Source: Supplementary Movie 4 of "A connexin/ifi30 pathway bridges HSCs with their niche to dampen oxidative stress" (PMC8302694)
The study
The authors use living zebrafish embryos to study how blood stem and progenitor cells interact with their niche in the tail, the caudal hematopoietic tissue (CHT), and how oxidative stress is handled there. One of their tools is heptanol, a drug that blocks connexin (gap junction) channels.

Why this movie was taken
Connexins act in many tissues, so the authors checked the effect of the drug on the cardiovascular system. This is the CHT region of a globin:GFP embryo at about 48 hours post fertilization, treated with 50 µM heptanol; a separate movie shows a non-treated embryo. Green is GFP in erythrocytes (red blood cells). Single panel, one channel. The printed scale bar reads 200 pixels; its physical size, the frame interval and the total duration are not given. The movie was identified from the supplement's list, file order and green label; an earlier draft numbered the movies differently.

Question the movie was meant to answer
What does blood circulation look like in the tail of an embryo treated with this dose of heptanol?

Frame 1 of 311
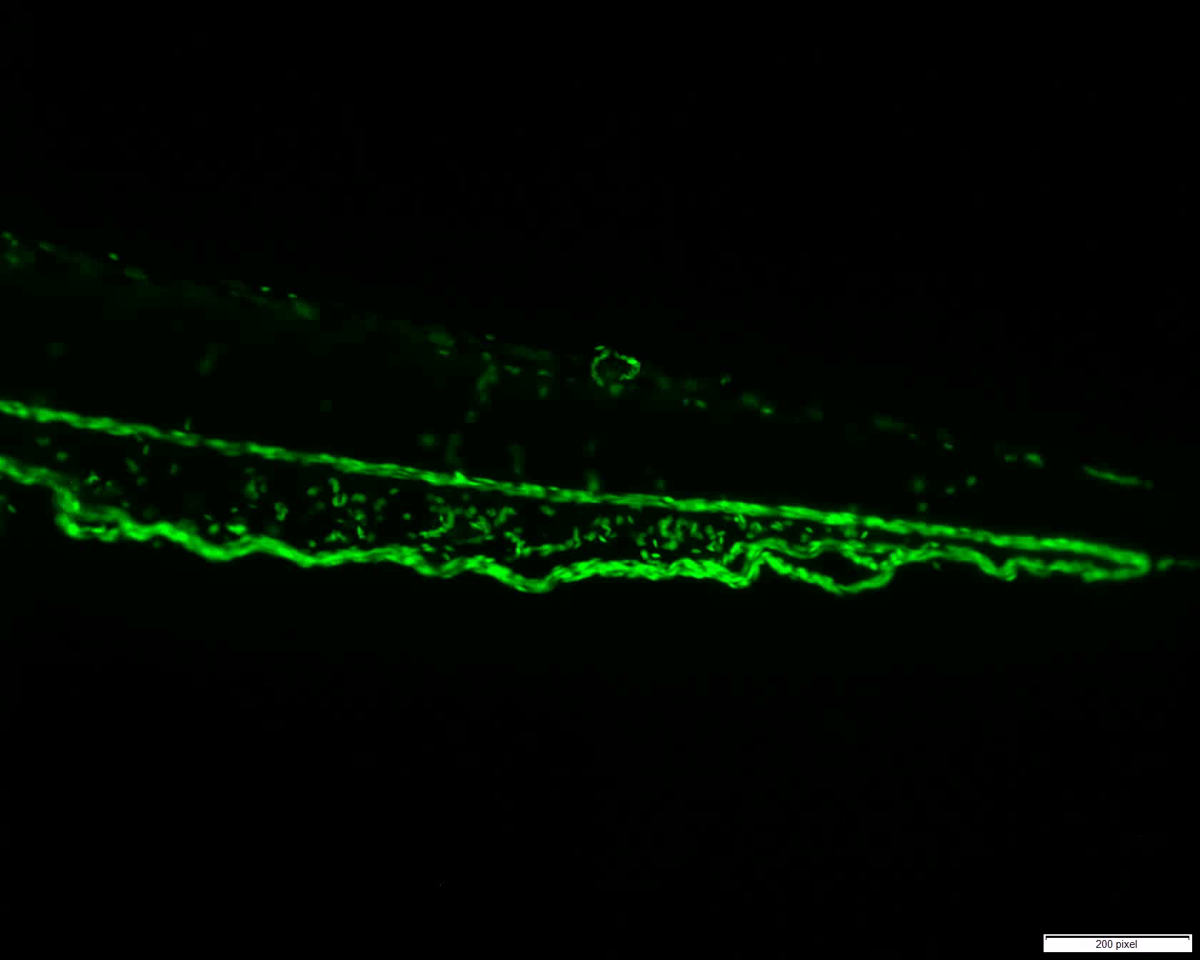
The tail circulation of this two-day embryo is a loop driven by the heart, traced here by erythrocytes carrying globin:GFP; vessel walls and blood stem cells are unlabelled. Blood normally runs tailward in the dorsal aorta, turns at the tail tip and returns in the caudal vein. Side branches climb between the somites to a dorsal vessel and drain back to the veins. Between aorta and main vein lies the venous plexus of the CHT, the niche where stem and progenitor cells lodge.

Heptanol could disturb this loop because connexins couple heart muscle cells, and also cells of the vessel wall, so a strong block might slow or stop the beat. The movie tests whether 50 µM does so.

At this moment the loop is filled with blood. Erythrocytes line up densely in the straight aorta, around the turn and through the wavy, locally split vein, while the plexus between them holds scattered, individually resolved cells. Intersegmental and dorsal vessels hold few, partly out-of-focus cells, and a small ring of them dorsally is probably a looped vessel. The continuous filling argues against gross blood loss or an empty tail, but stalled blood could also look like this, so flow must be judged from later frames.

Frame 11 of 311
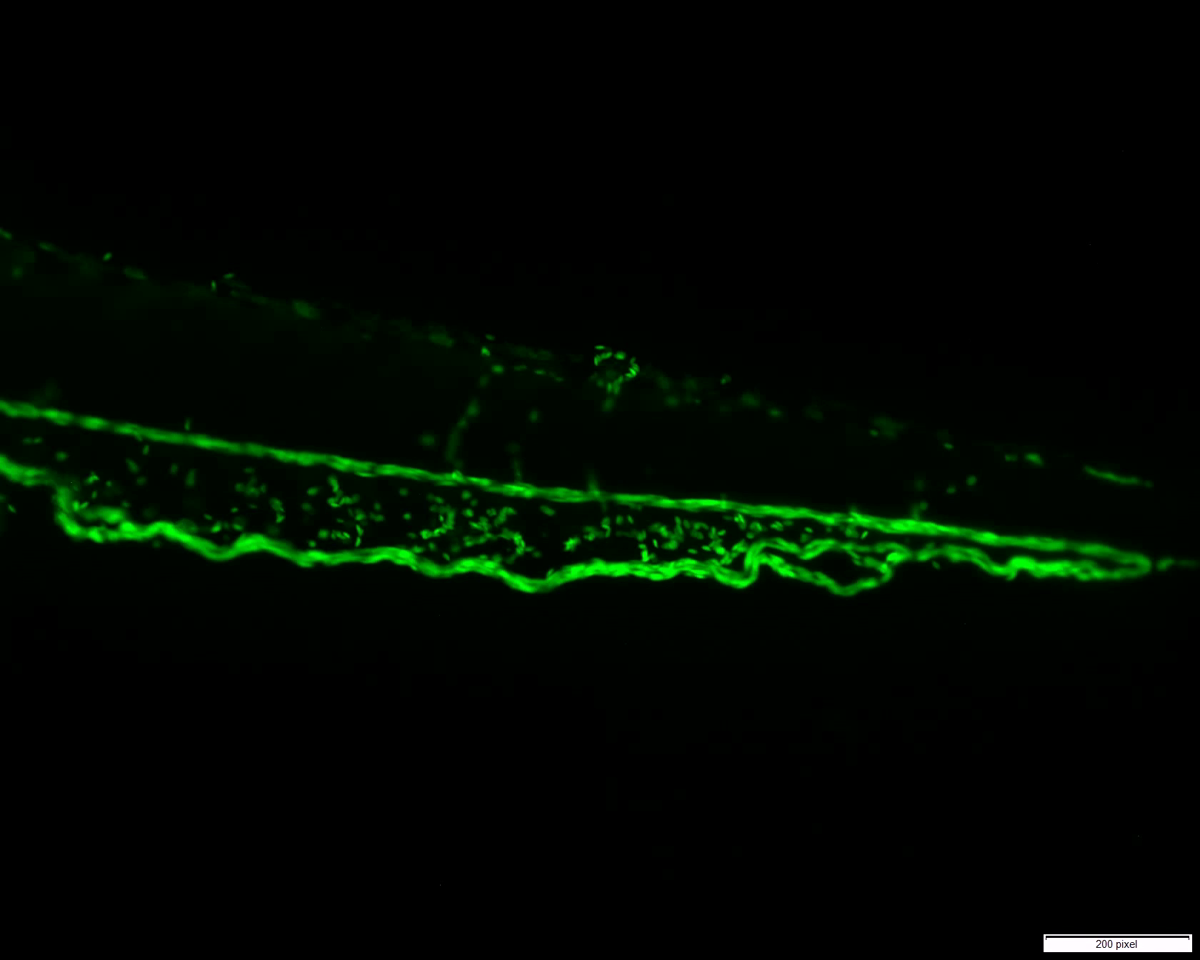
Blood is moving, in pulses, so the stalled-blood alternative from the first note can be dropped for the main loop. Erythrocytes in the aorta and vein are resolvable as grains at first, smear into smooth streaks around frames 5 to 6, regain their grain by frames 8 to 9, smear again at frame 10 and are grainy at frame 11. Slower cells in the plexus and dorsal tail stay distinct at frame 6, so the smear is motion blur rather than lost focus. The likely cause is a heartbeat speeding the column, then letting it slow, with surges about five frames apart. The vein smears too, suggesting that the pulse carries through the short turn at the tail tip.

Side branches also carry blood: cells now line an intersegmental vessel, and those in the dorsal ring and the branch beneath it have rearranged. Plexus cells shift only partly, many keeping their places, while a file of cells in the far dorsal tail does not move, probably in a poorly perfused segment. At this dose the heart evidently still pumps.

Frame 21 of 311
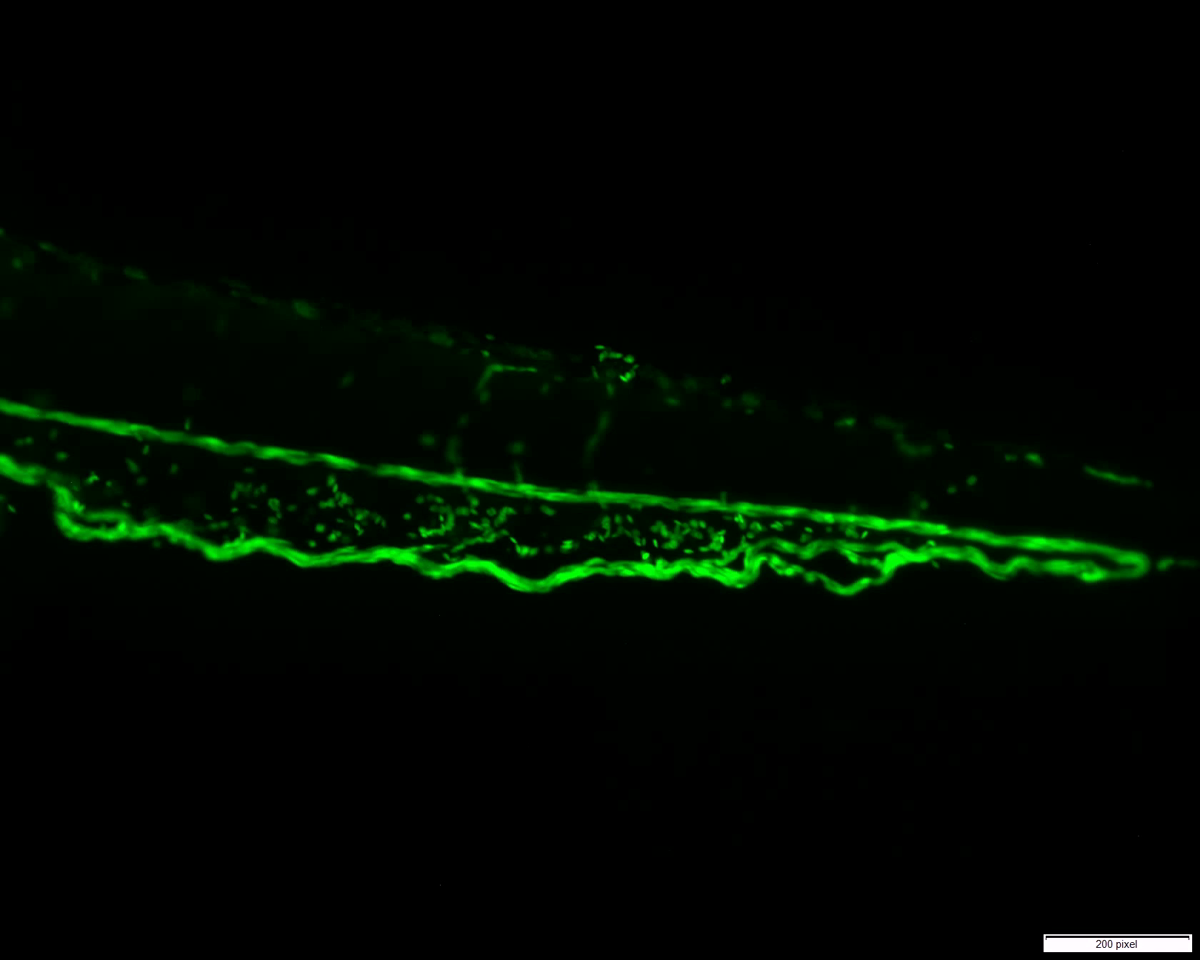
The main loop has taken another surge, and direction can now be read in places. Aortic blood, grainy at frame 14, blurs into a smooth column at 16 and is grainy again by 18 to 19, so the heart is still driving repeated pulses. In the grainy phases patches of aortic cells can be followed tailward from frame to frame, as expected of an artery. Rate cannot be given in beats per minute without a frame interval.

In the lower limb of the split vein, a stretch poor in erythrocytes travels from the tail side toward the trunk between frames 16 and 21, with dense blood refilling behind it: the vein returns blood headward, as in normal circulation. Near the tail, cells rise through an intersegmental vessel and reach its dorsal bend by frame 21, so it probably carries arterial blood from the aorta. Beneath the ring, the front of cells extends ventrally, suggesting a draining branch.

Many plexus cells still keep their places, as does the far dorsal file, so perfusion remains uneven. Whether heptanol contributes needs the untreated embryo.

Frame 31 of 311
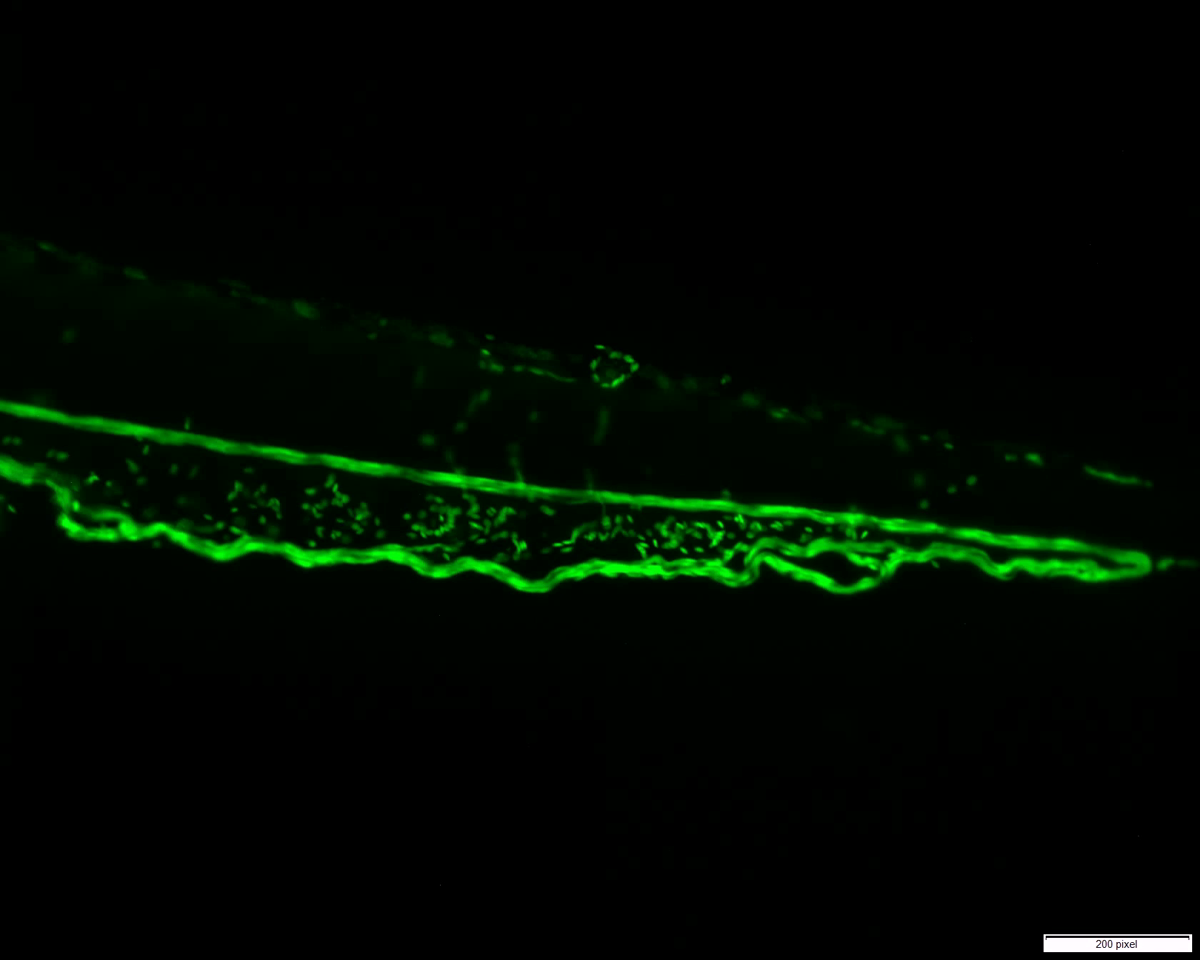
The heart keeps driving pulses at a similar strength. Aortic erythrocytes are grainy at frame 24, smear at 26, regain grain by 29 and smear again by 31. The lower limb of the split vein, patchy with erythrocytes at frame 21, is now a continuous column, so its earlier sparse stretch was a passing gap in the cell supply rather than a blockage.

The dorsal circuit is now easier to read. Cells from the bent intersegmental vessel advance along the dorsal vessel toward the ring, which fills into a nearly complete circle. Beneath it, the long file of cells breaks up and a short new one appears just below the ring, supporting the earlier suggestion of ventral drainage. Nearer the tail, a cell climbs from the aorta between frames 24 and 29 and another follows, strengthening the arterial reading there.

Many plexus cells and the far dorsal file still barely move. Pulsatile flow therefore reaches fine side branches under heptanol, though a milder effect cannot be excluded.

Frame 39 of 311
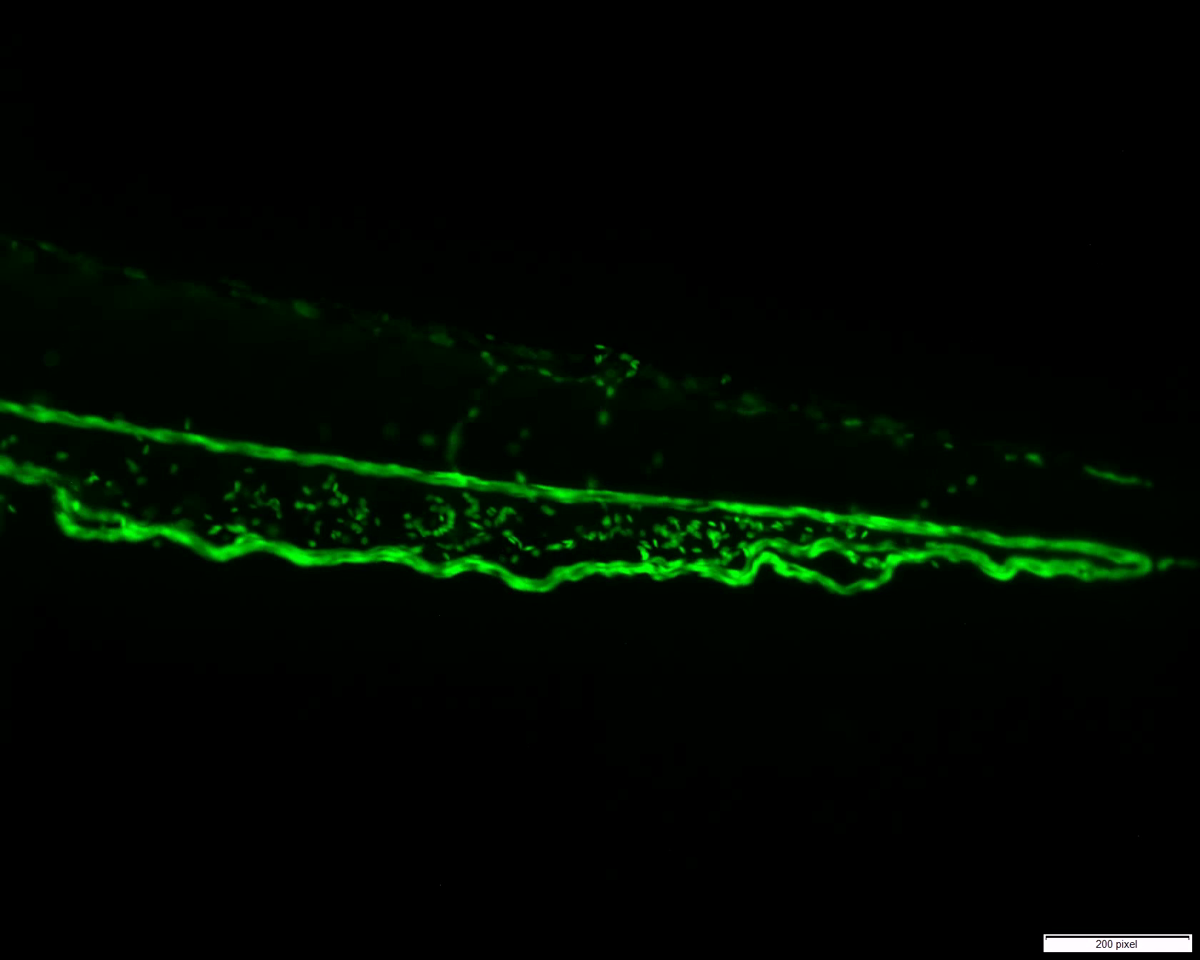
The dorsal circuit now shows its whole route: blood climbs from the aorta, runs along the dorsal vessel and leaves ventrally. In the bent intersegmental vessel two streams overlap. With the surge at frames 38 to 39 erythrocytes smear upward from the aorta, while a separate cell in its upper part sinks slowly from 33 to 39. The side view superimposes both flanks, so an artery and a vein probably lie one behind the other here; the sinking cell belongs to drainage. Farther along, a cell emerges at the base of the ring at frames 34 to 35 and a short file descends by 39, while the earlier file sinks toward the level of the aorta. This strengthens the draining-branch reading, though the join to the vein is unseen.

The heart supplies the push. Aortic cells, separable at frames 35 to 36, blur into a fast column at 37 to 38 and begin to regain grain at 39. A small gap in the lower limb of the split vein at 36 has refilled by 38.

In the plexus, a few cells string out along one channel while most keep their places, probably in slow or stagnant channels. The heptanol-treated loop shows no sign of failing over this interval.

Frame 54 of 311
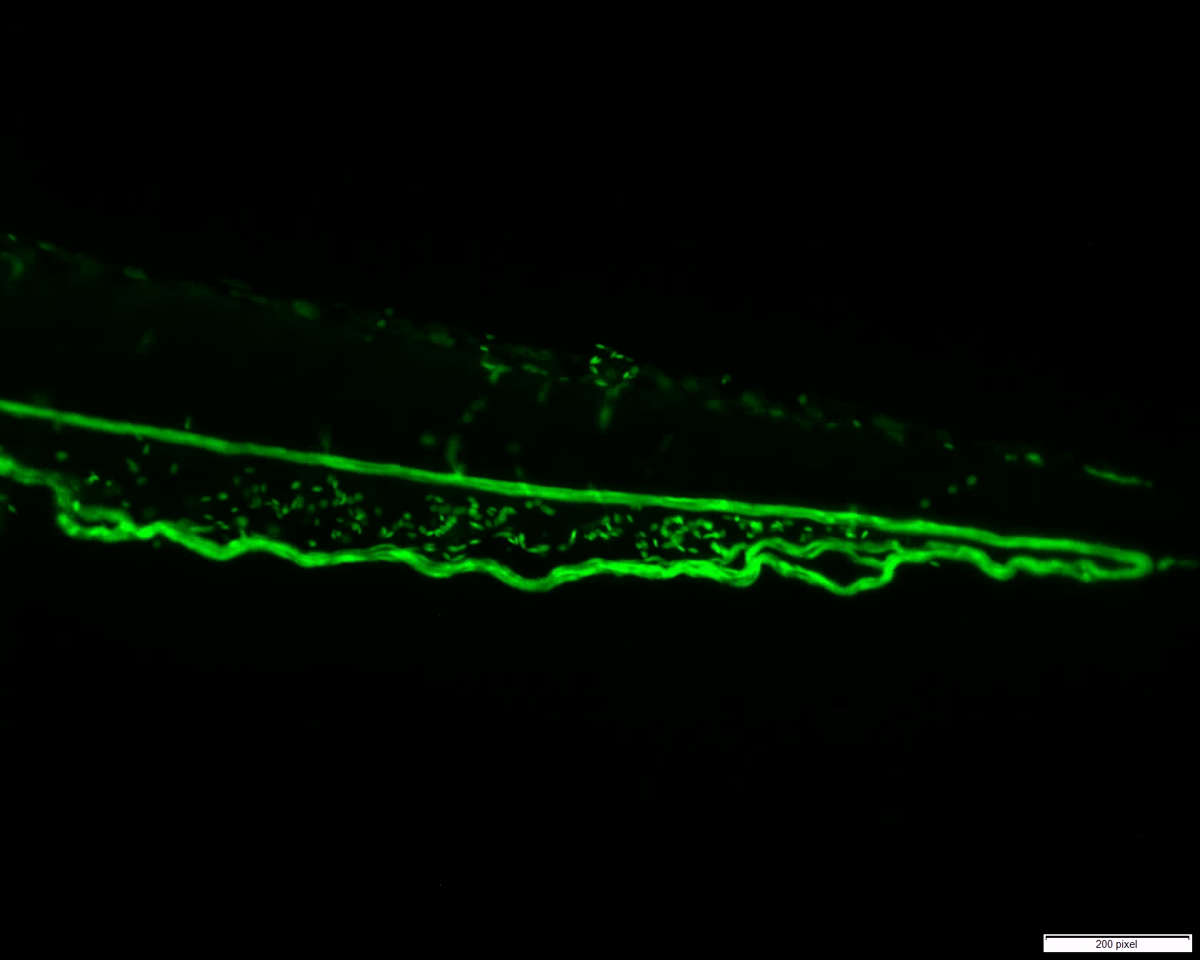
The draining branch beneath the dorsal ring empties in successive batches, so the side circuit keeps turning over. The short file seen at frame 39 lengthens by 41, sinks toward the aorta by 44 to 47 and has mostly left by 49, when a faint streak appears just under the aorta in line with it. The branch therefore probably passes beside the aorta into the venous plexus, though this single, weak sighting does not prove the join. A fresh file leaves the ring at 51 and lengthens by 54, while the bent intersegmental vessel still carries cells up from the aorta.

The heart continues to surge: aortic blood is grainy at 46 to 47, smooth at 48 to 49, grainy at 50 and a smooth column again at 54, so the surges stay about five frames apart. Some plexus cells rearrange along their channels, but many are nearly stationary, as is the far dorsal file. Heptanol at this dose has not visibly stopped fine-branch perfusion; a modest slowing would need the untreated embryo to judge.

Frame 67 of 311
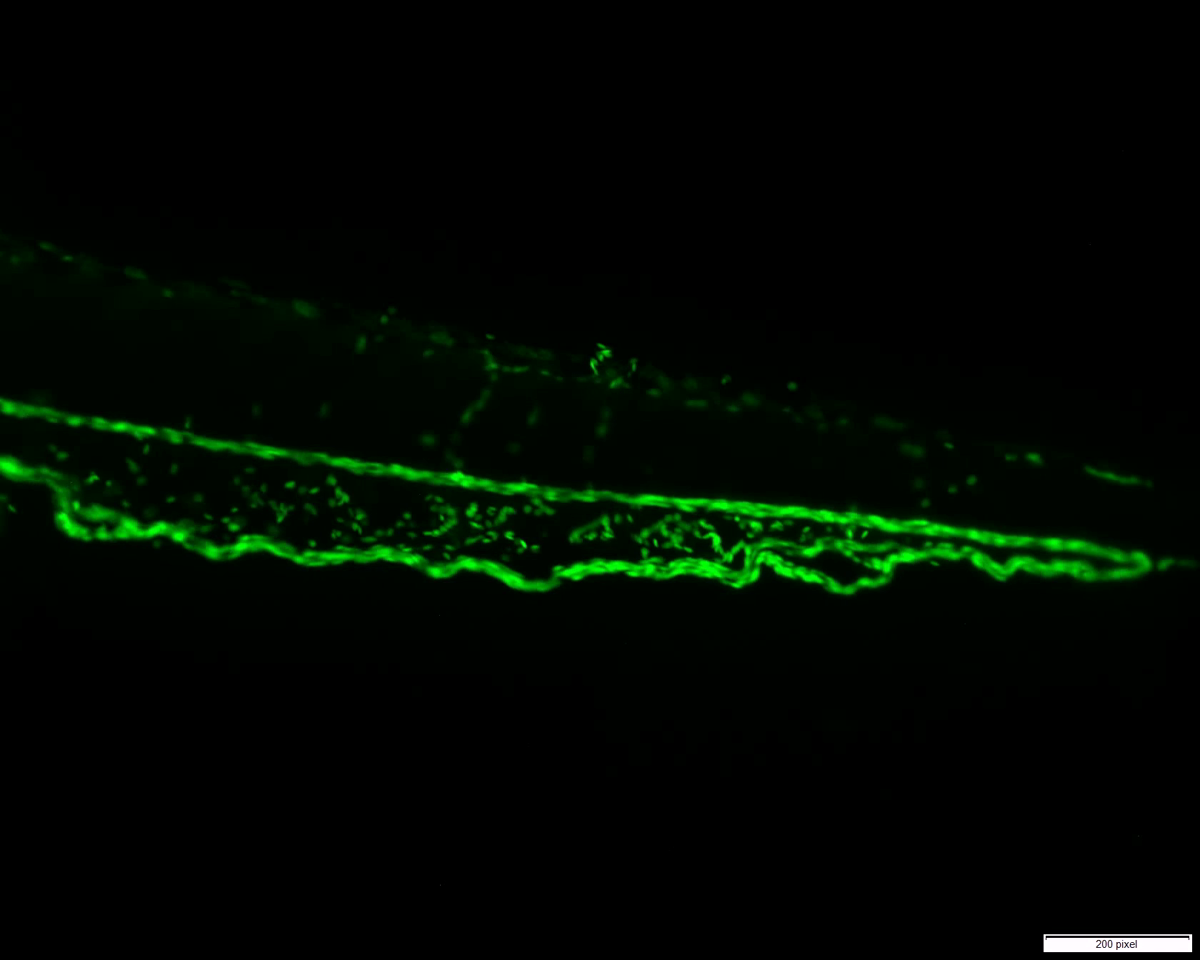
The draining branch now shows its connection to the niche: blood that has passed through the dorsal circuit enters the venous plexus of the CHT. The file below the ring lengthens at frame 56 and reaches the aorta by 58. By 61 erythrocytes stand in line just above and just below the aorta, and by 65 they form a short column inside the plexus that bends toward the trunk. This gives much firmer support than the weak streak at frame 49; the branch probably passes beside the aorta. Another batch is already descending by 65 to 67.

The plexus is also more mobile than earlier notes implied. A string of cells just above the vein thins out between 58 and 61, leaving a sparse stretch, and cells line a channel toward the vein's fork, a probable outlet. Many others keep their places.

Aortic blood alternates between smooth (54, 65) and grainy (56, 61, 67), so cardiac pulsing and niche perfusion both persist under heptanol.

